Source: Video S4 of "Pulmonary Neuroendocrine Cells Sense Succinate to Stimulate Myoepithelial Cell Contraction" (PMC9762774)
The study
The authors study rare neuroendocrine cells in the submucosal glands of pig and human airways, and test how signals in the airway might act on other gland cells, including the myoepithelial cells that wrap around the glands.

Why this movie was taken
It tests isolated myoepithelial cells in a dish. Primary cells from tracheal submucosal glands of 1 to 2 month old pigs were grown for 4 days on Matrigel-coated dishes. The authors pick out myoepithelial cells by their angular body and several long branches. Imaging is brightfield, with no fluorescent marker. Two panels: left, cells pre-incubated with vehicle; right, cells pre-incubated with 2 µM MRS2500, a P2Y1 receptor antagonist, for about 30 minutes. One image per minute, 20 frames, printed clock 00:00:00 to 00:19:00 (hours:minutes:seconds). ATP (0.1 mM) was added to both at the 10th imaging cycle; a label marks it. Scale bar 50 µm.

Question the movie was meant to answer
Does adding ATP change the shape or spread area of myoepithelial cells, and does blocking the P2Y1 receptor make any difference?

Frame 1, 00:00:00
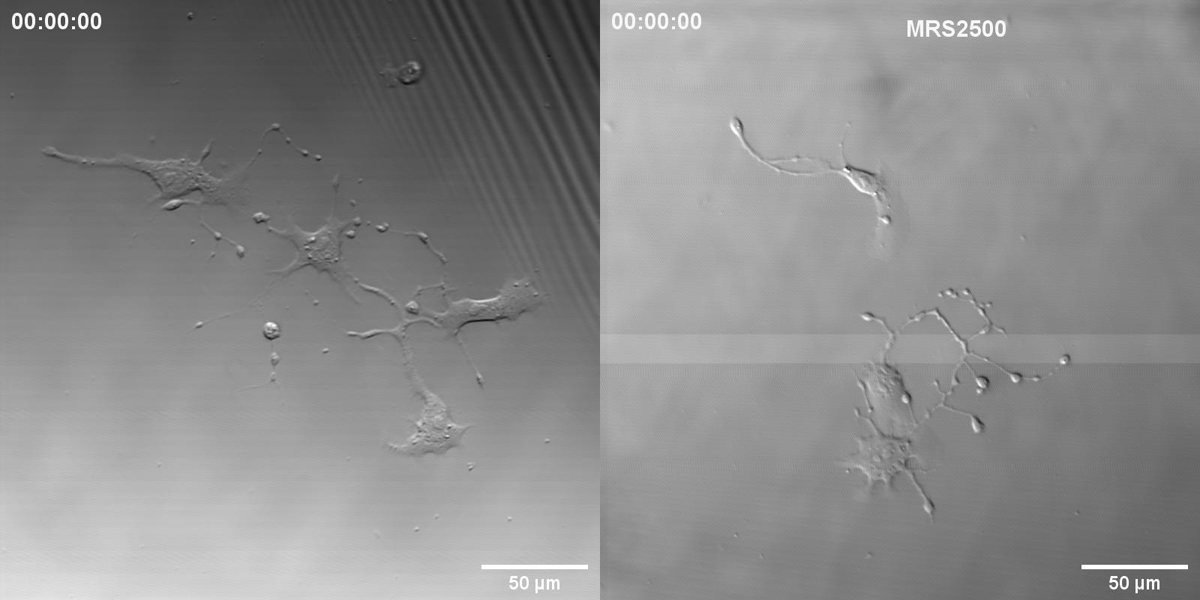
Myoepithelial cells wrap the secretory acini and ducts of airway glands with branched, actin-rich arms, and in other glands they contract to squeeze fluid out and brace the epithelium. Here they are isolated from the gland and attached only to Matrigel, so any contraction should show as arms shortening or the spread body drawing in.

The experiment asks whether extracellular ATP triggers this through P2Y1. In other cells this receptor couples through Gq to calcium release, which can activate myosin. Its main agonist is ADP; ATP acts partly by rapid breakdown to ADP and is itself only a partial agonist (PMC10997570). MRS2500 blocks P2Y1, but not other P2Y or P2X receptors.

No ATP is present yet, so this is the resting state. The vehicle cells are spread thin, with angular bodies, broad lamellae and long tapering arms, several reaching close to neighbouring cells. The MRS2500 group has one slender cell with a faint, flat skirt at one end and a cluster with flat bodies and a highly branched arbor. Beads along thin processes in both groups probably mark swellings or retraction remnants, so some remodelling likely preceded ATP. The groups differ in shape already, so each cell is best compared with its own baseline.

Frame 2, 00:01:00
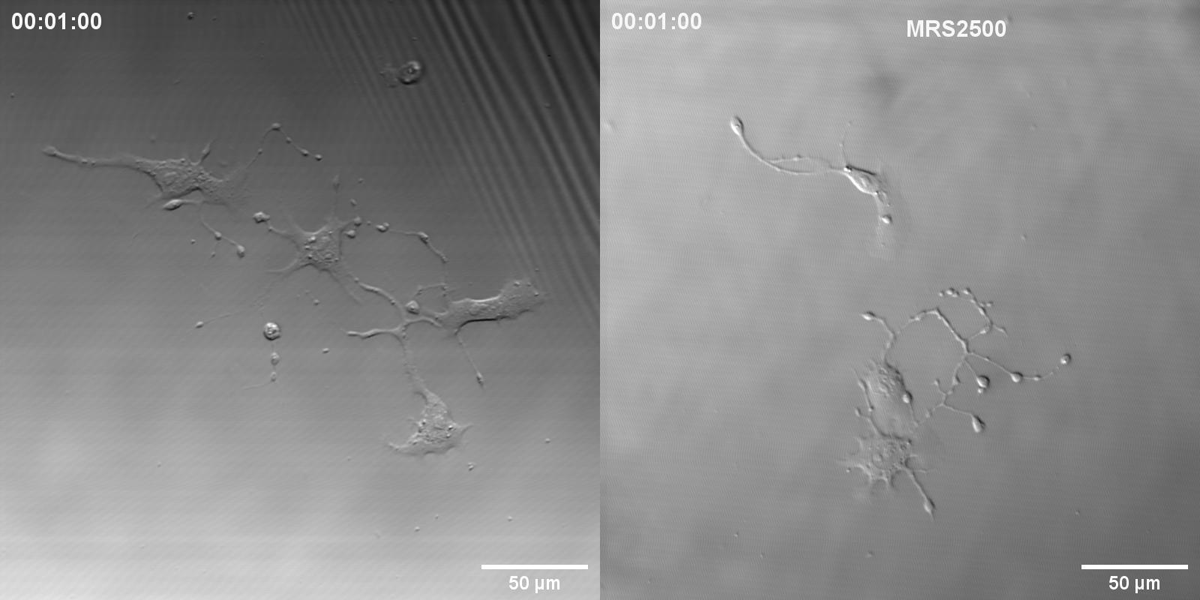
The myoepithelial cells hold their resting shape over this minute. In the vehicle group, the angular bodies, thin lamellae and long arms keep their outlines and their reach toward neighbours. The MRS2500 cells likewise keep their branched arbor and flat bodies. At most, the faint skirt of the slender MRS2500 cell shifts slightly at its edge, which is too small to separate from ordinary lamellar flicker.

Without added ATP, the pull of actin and myosin inside each cell is probably balanced by its adhesions to Matrigel, so arms under tension need not shorten. The beads also stay in place along the thin processes, so whatever formed them is not advancing noticeably at this timescale. One quiet minute does not rule out slow drift, but it begins a baseline for judging any later drawing-in. It says nothing yet about P2Y1, because no ATP has been added for the receptor to respond to.

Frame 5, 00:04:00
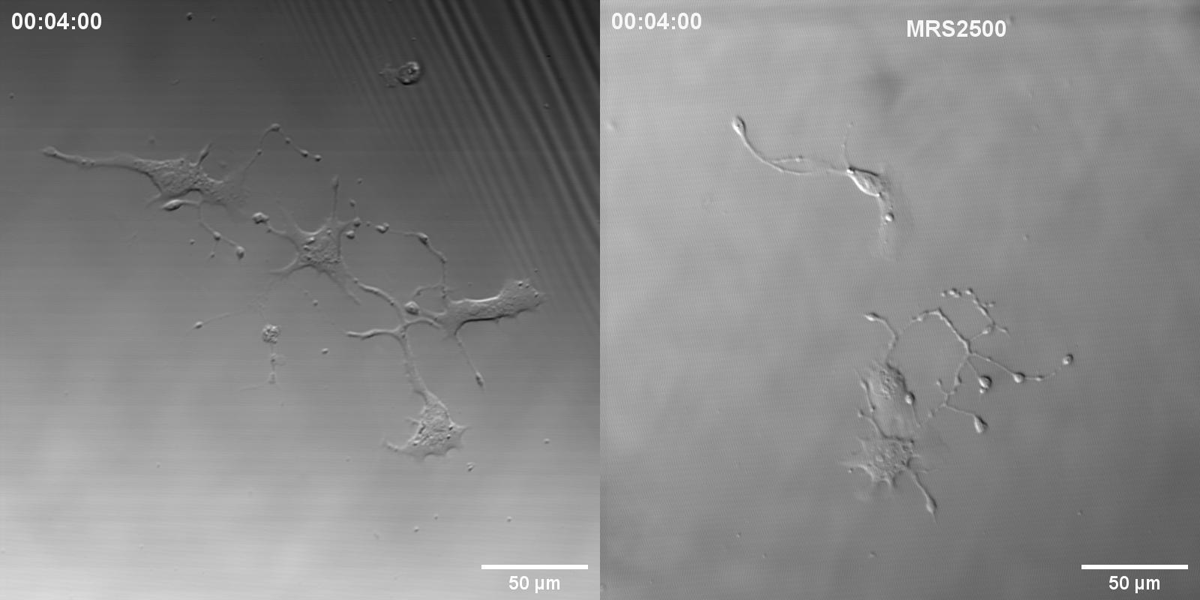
Both groups keep their overall spread and reach before ATP, but the vehicle cells are not wholly static. The lowest cell's margin becomes more scalloped, with short points on its side and lower edge, and small spikes sharpen under the elongated neighbour. Lamellae probably pull back between adhesion sites that hold, as actin turns over, although a slight focus change could exaggerate this. The main bodies do not draw in and the long arms do not shorten, so this is local edge remodelling rather than whole-cell contraction.

The clearest event is in the small rounded body lying apart from the vehicle cells. Between 2 and 3 minutes it turns from round and refractile to grainy and collapsed. The beads trailing from it lose contrast in the same minute, and the nearer one puts out a faint, balloon-like bleb that is fading by 4 minutes. Nearby structures stay sharp, so body and beads probably lost membrane integrity together. It could be a dying cell or a fragment.

MRS2500 cells keep their outlines, though the bead on the slender cell's skirt creeps about 1 µm closer to the body.

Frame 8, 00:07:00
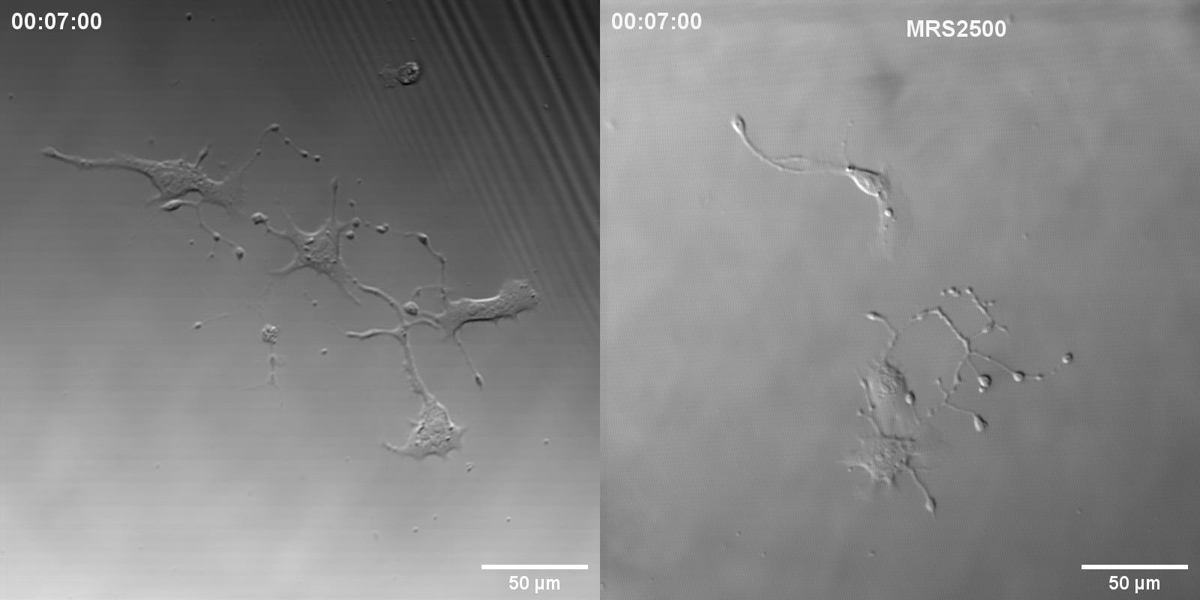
The myoepithelial cells still hold their overall spread before ATP, with slow remodelling confined to thin margins. In the vehicle group, the elongated cell's broad end draws in by roughly 2 µm at most and its edge becomes more jagged, while the lowest cell's side tail looks more sharply set off from the body. Its corner points stay put, which fits lamella withdrawing between Matrigel adhesions that still hold, although this field is slowly losing focus. The long arms keep their length and contacts, so there is no whole-cell contraction.

The slender MRS2500 cell moves material along its skirt without pulling the skirt in. The bead there is now about 4 µm nearer the body than at the start, while the skirt's tip and side margins hold their place. Inward actin flow or membrane drawn back toward the body could carry it. The neighbouring cluster and its arbor stay steady.

Both groups therefore have slow activity without added ATP: edge withdrawal in vehicle cells and inward bead movement in an MRS2500 cell. An ATP response would have to be faster or larger than this drift. The grainy vehicle body does not recover, consistent with the loss of integrity suggested earlier.

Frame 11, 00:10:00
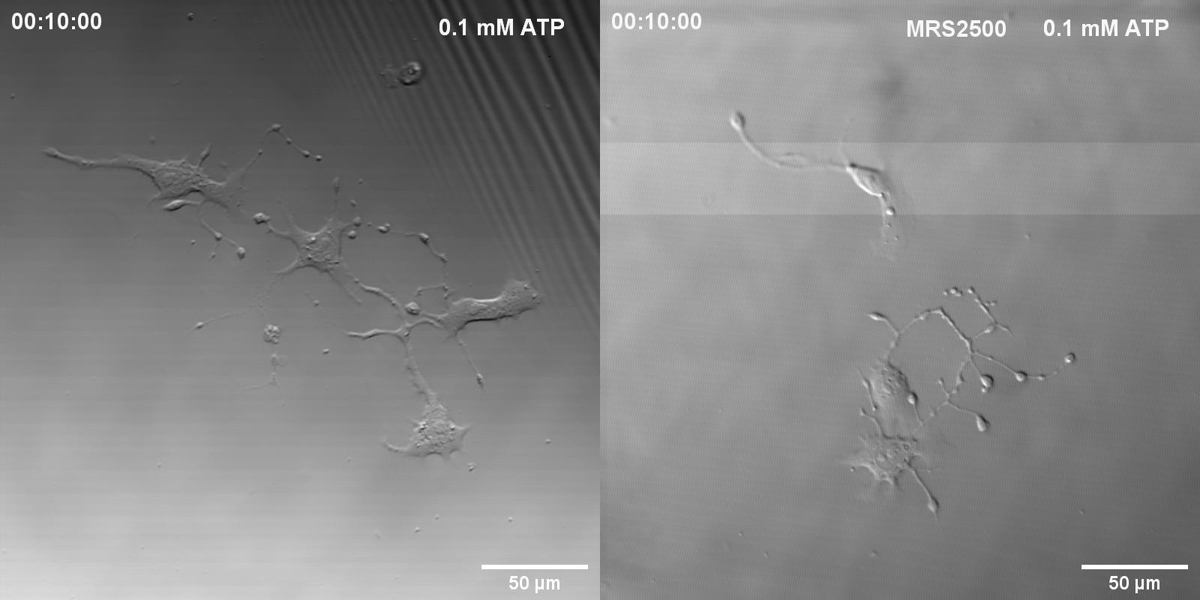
ATP has now reached the dish (label at 9 minutes), but one minute later neither group shows a clear whole-cell contraction. The vehicle cells keep their long arms and their reach toward neighbours. The arm linking the lowest cell to its neighbours carries a comb of short side points, and the lowest cell's margin has sharper ones. Both are already visible at 9 minutes, so they continue the earlier edge withdrawal rather than answer ATP, and a return to better focus helps reveal them. In the MRS2500 group, the arbor, its beads and the flat bodies hold their positions. The slender cell's skirt still reaches about as far as before while its bead creeps another 1 to 2 µm toward the body, as it did before ATP.

If receptors are engaged in the vehicle cells, calcium has probably already risen unseen. In the companion Fura-2 recording of another such cell, the dye ratio shifts within about 10 seconds of 0.1 mM ATP and is back near baseline within about two minutes. Slow arrival of ATP is therefore a less likely reason for the lack of shape change than the time needed for myosin to build force against Matrigel adhesions. The lack of early shape change does not yet separate the groups, but it shows that adding ATP did not dislodge the cells.

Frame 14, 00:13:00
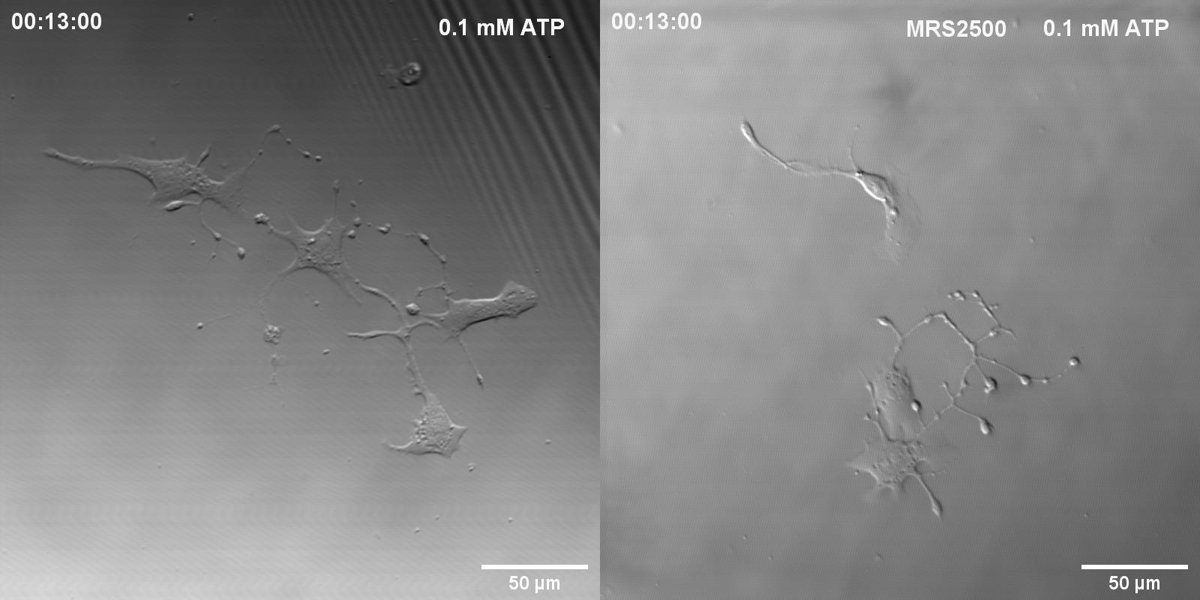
The vehicle myoepithelial cells now seem to tighten, within about three minutes of ATP. Between 11 and 12 minutes the lowest cell's scalloped margin is replaced by smoother, inward-curving arcs between fewer corners. In the same minute the elongated cell's lower edge straightens, its fine spikes shorten and its broad end tapers. The outlines change more than their reach: the lowest cell's outer corner and the elongated cell's end have each moved in by only about 1 to 2 µm. The central cell's edges look tauter without an evident loss of area. The long arms barely shorten and the contacts hold, so tension probably rises in the body while firm Matrigel adhesions pin the corners. Myosin activation downstream of purinergic calcium release would fit, though earlier edge drift and refocusing could account for part of this.

The MRS2500 cells show no comparable tightening: the arbor keeps its geometry, the flat bodies stay spread and the slender cell keeps its skirt. Focus is lost at 11 minutes and the field then shifts, so the faint sheet beside that cell is probably revealed rather than newly spread. The difference is consistent with P2Y1 involvement, but it is small and rests on few cells.

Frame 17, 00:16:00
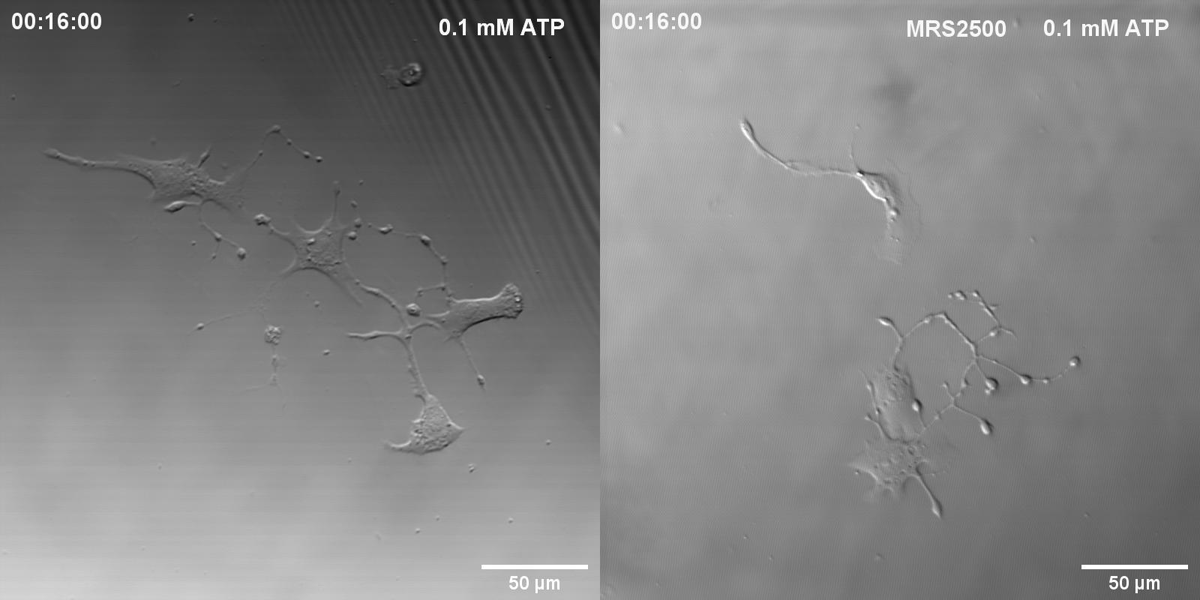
The vehicle myoepithelial cells now contract more clearly, five to seven minutes after ATP. The elongated cell's broad end pulls back by about 6 µm between 13 and 16 minutes, speeding up from roughly 1.5 to nearly 3 µm per minute, and turns blunt and ridged from 15 minutes. The lowest cell loses its lower outer corner between 14 and 15 minutes and becomes a smooth-edged crescent, while its remaining outer tip moves in only about 2 µm. This exceeds their pre-ATP edge drift. The steady, accelerating retreat of the elongated end fits tension gathering the thin sheet into folds as peripheral adhesions give way, although loss of protrusive actin could also contribute. The lost corner may mark one adhesion letting go. The central cell's edges stay taut, while long arms and cell contacts hold, so spread area falls mainly at the free margins.

The MRS2500 cells show no matching retraction. Their arbor and flat bodies keep their extent, and the slender cell's skirt keeps its tip and side margins. That strengthens the case for P2Y1-driven actomyosin tension, but firmer adhesion or different starting shapes could also keep these few cells spread.

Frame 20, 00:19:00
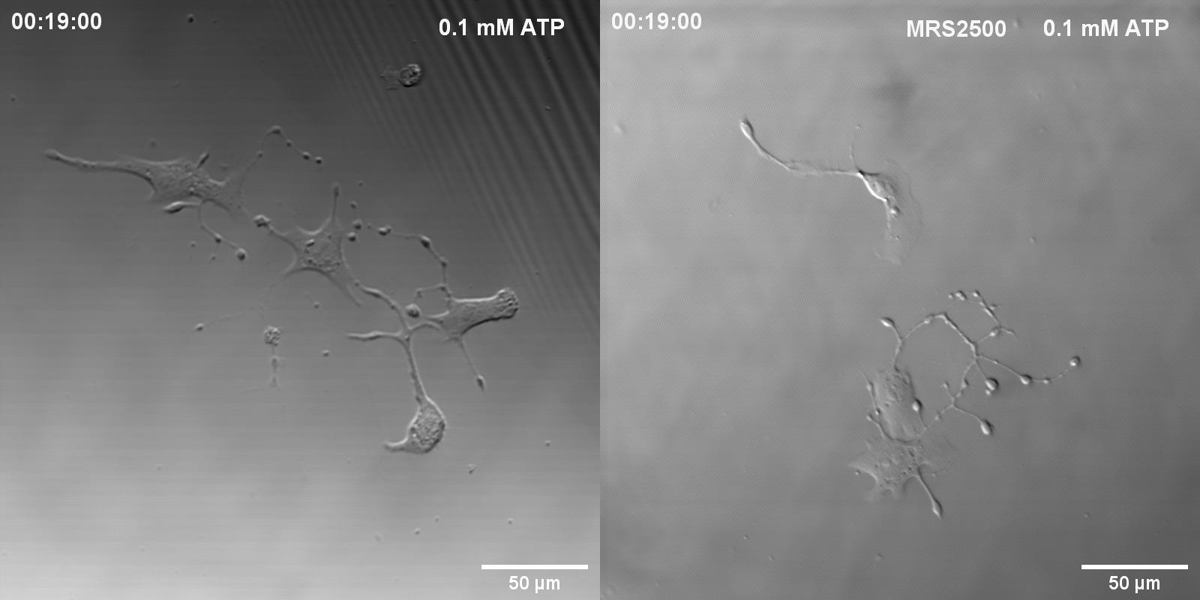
The vehicle myoepithelial cells keep contracting eight to ten minutes after ATP, most strongly in the lowest cell. Its outer tip starts inward by 17 minutes and keeps going at roughly 2 to 3 µm per minute, for a total of at least 7 µm by 19 minutes, as the body becomes a rounded, thicker-looking knob. A short tail and the arm to its neighbours stay attached, and the arm's fringe of side points smooths away. Once the outer anchorage yields, cortical tension probably gathers the cytoplasm steadily into a smaller footprint, rather than in one sudden snap. The elongated cell's blunt end draws back only 2 to 3 µm more and has almost stopped by 19 minutes. The central and uppermost cells barely change in area, so responses differ between cells, perhaps through receptor level or adhesion strength.

The MRS2500 cells keep their flat bodies, skirt and arbor; only the bead on the skirt creeps slightly closer to the body. ATP is therefore followed by reduced spread area in some vehicle cells but not visibly in blocked ones, as expected if P2Y1 drives the contraction. The pre-ATP edge drift in vehicle cells and the small sample still limit that conclusion.

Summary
Myoepithelial cells wrap airway glands and probably squeeze them using actin and myosin. In these isolated cells, adhesions to Matrigel resist that pull, so tension shows as body margins drawing in. Before ATP (0 to 8 minutes), both groups kept their arms and overall spread, though thin edges of some vehicle cells became more scalloped or jagged and the elongated cell's end drew in by about 2 µm. ATP was labelled at 9 minutes, and at 10 minutes neither group had clearly contracted.

Between 11 and 12 minutes, the lowest vehicle cell formed taut, inward-curving edges and the elongated cell's broad end began to taper. The elongated end then retracted at an increasing rate from 13 to 16 minutes and slowed. The lowest cell lost a corner between 14 and 15 minutes, and its outer tip moved in steadily from 16 to 19 minutes as it gathered into a rounded knob. Long arms and contacts held, and the central and uppermost cells changed little in area. The MRS2500 cells kept their arbor, skirt and flat bodies throughout. Calcium release through P2Y1, followed by myosin activation, is a plausible route, but neither was imaged here. In the companion Fura-2 recording of another cell, the calcium response to ATP starts within about 10 seconds and is nearly over within about two minutes, so if these cells behave alike, contraction outlasts the calcium rise.

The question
Partly. ATP was followed by a change in shape and a smaller spread area in two of the four main vehicle cells. Comparing 10 minutes with 16 and 19 minutes shows this best: the elongated cell's end and the lowest cell's outer tip each draw in by about 10 µm, well beyond the edge drift of about 2 µm seen between 0 and 10 minutes. The MRS2500 cells show no comparable loss of extent over the same frames, so blocking P2Y1 appears to prevent the response. However, the few cells differ in starting shape, some vehicle edges were already withdrawing, and focus shifts in the MRS2500 field around 11 minutes. There is also no vehicle group without ATP, so the movie supports P2Y1 involvement without proving it.

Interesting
1. The vehicle cells retract their free margins, while long arms barely shorten. Arms may be better anchored or stiffer than lamellae. I am fairly confident of the pattern but not the cause. Traction force microscopy with labelled actin and paxillin would test it.

2. A small rounded vehicle body turns grainy and collapses between 2 and 3 minutes, before ATP, as a trailing bead puts out a pale bleb. Neighbouring edges are more scalloped by 4 minutes. If it lysed, leaked nucleotides might have primed nearby cells. The collapse is clear, but the link is a guess, as bath dilution could prevent it. Apyrase, or laser lysis of one cell beside a calcium-reporting neighbour, would test this.

3. A bead on the slender MRS2500 cell's skirt travels toward the body, closing about 5 µm by 10 minutes and about 3 µm more by 19 minutes, while the skirt's tip stays put. The movement began before ATP, so ATP did not start it. Inward actin flow may continue under P2Y1 block, with adhesions preventing it from pulling in the edge. The movement is clear, but the cause is a guess. Labelled actin, with a myosin inhibitor, would test it.

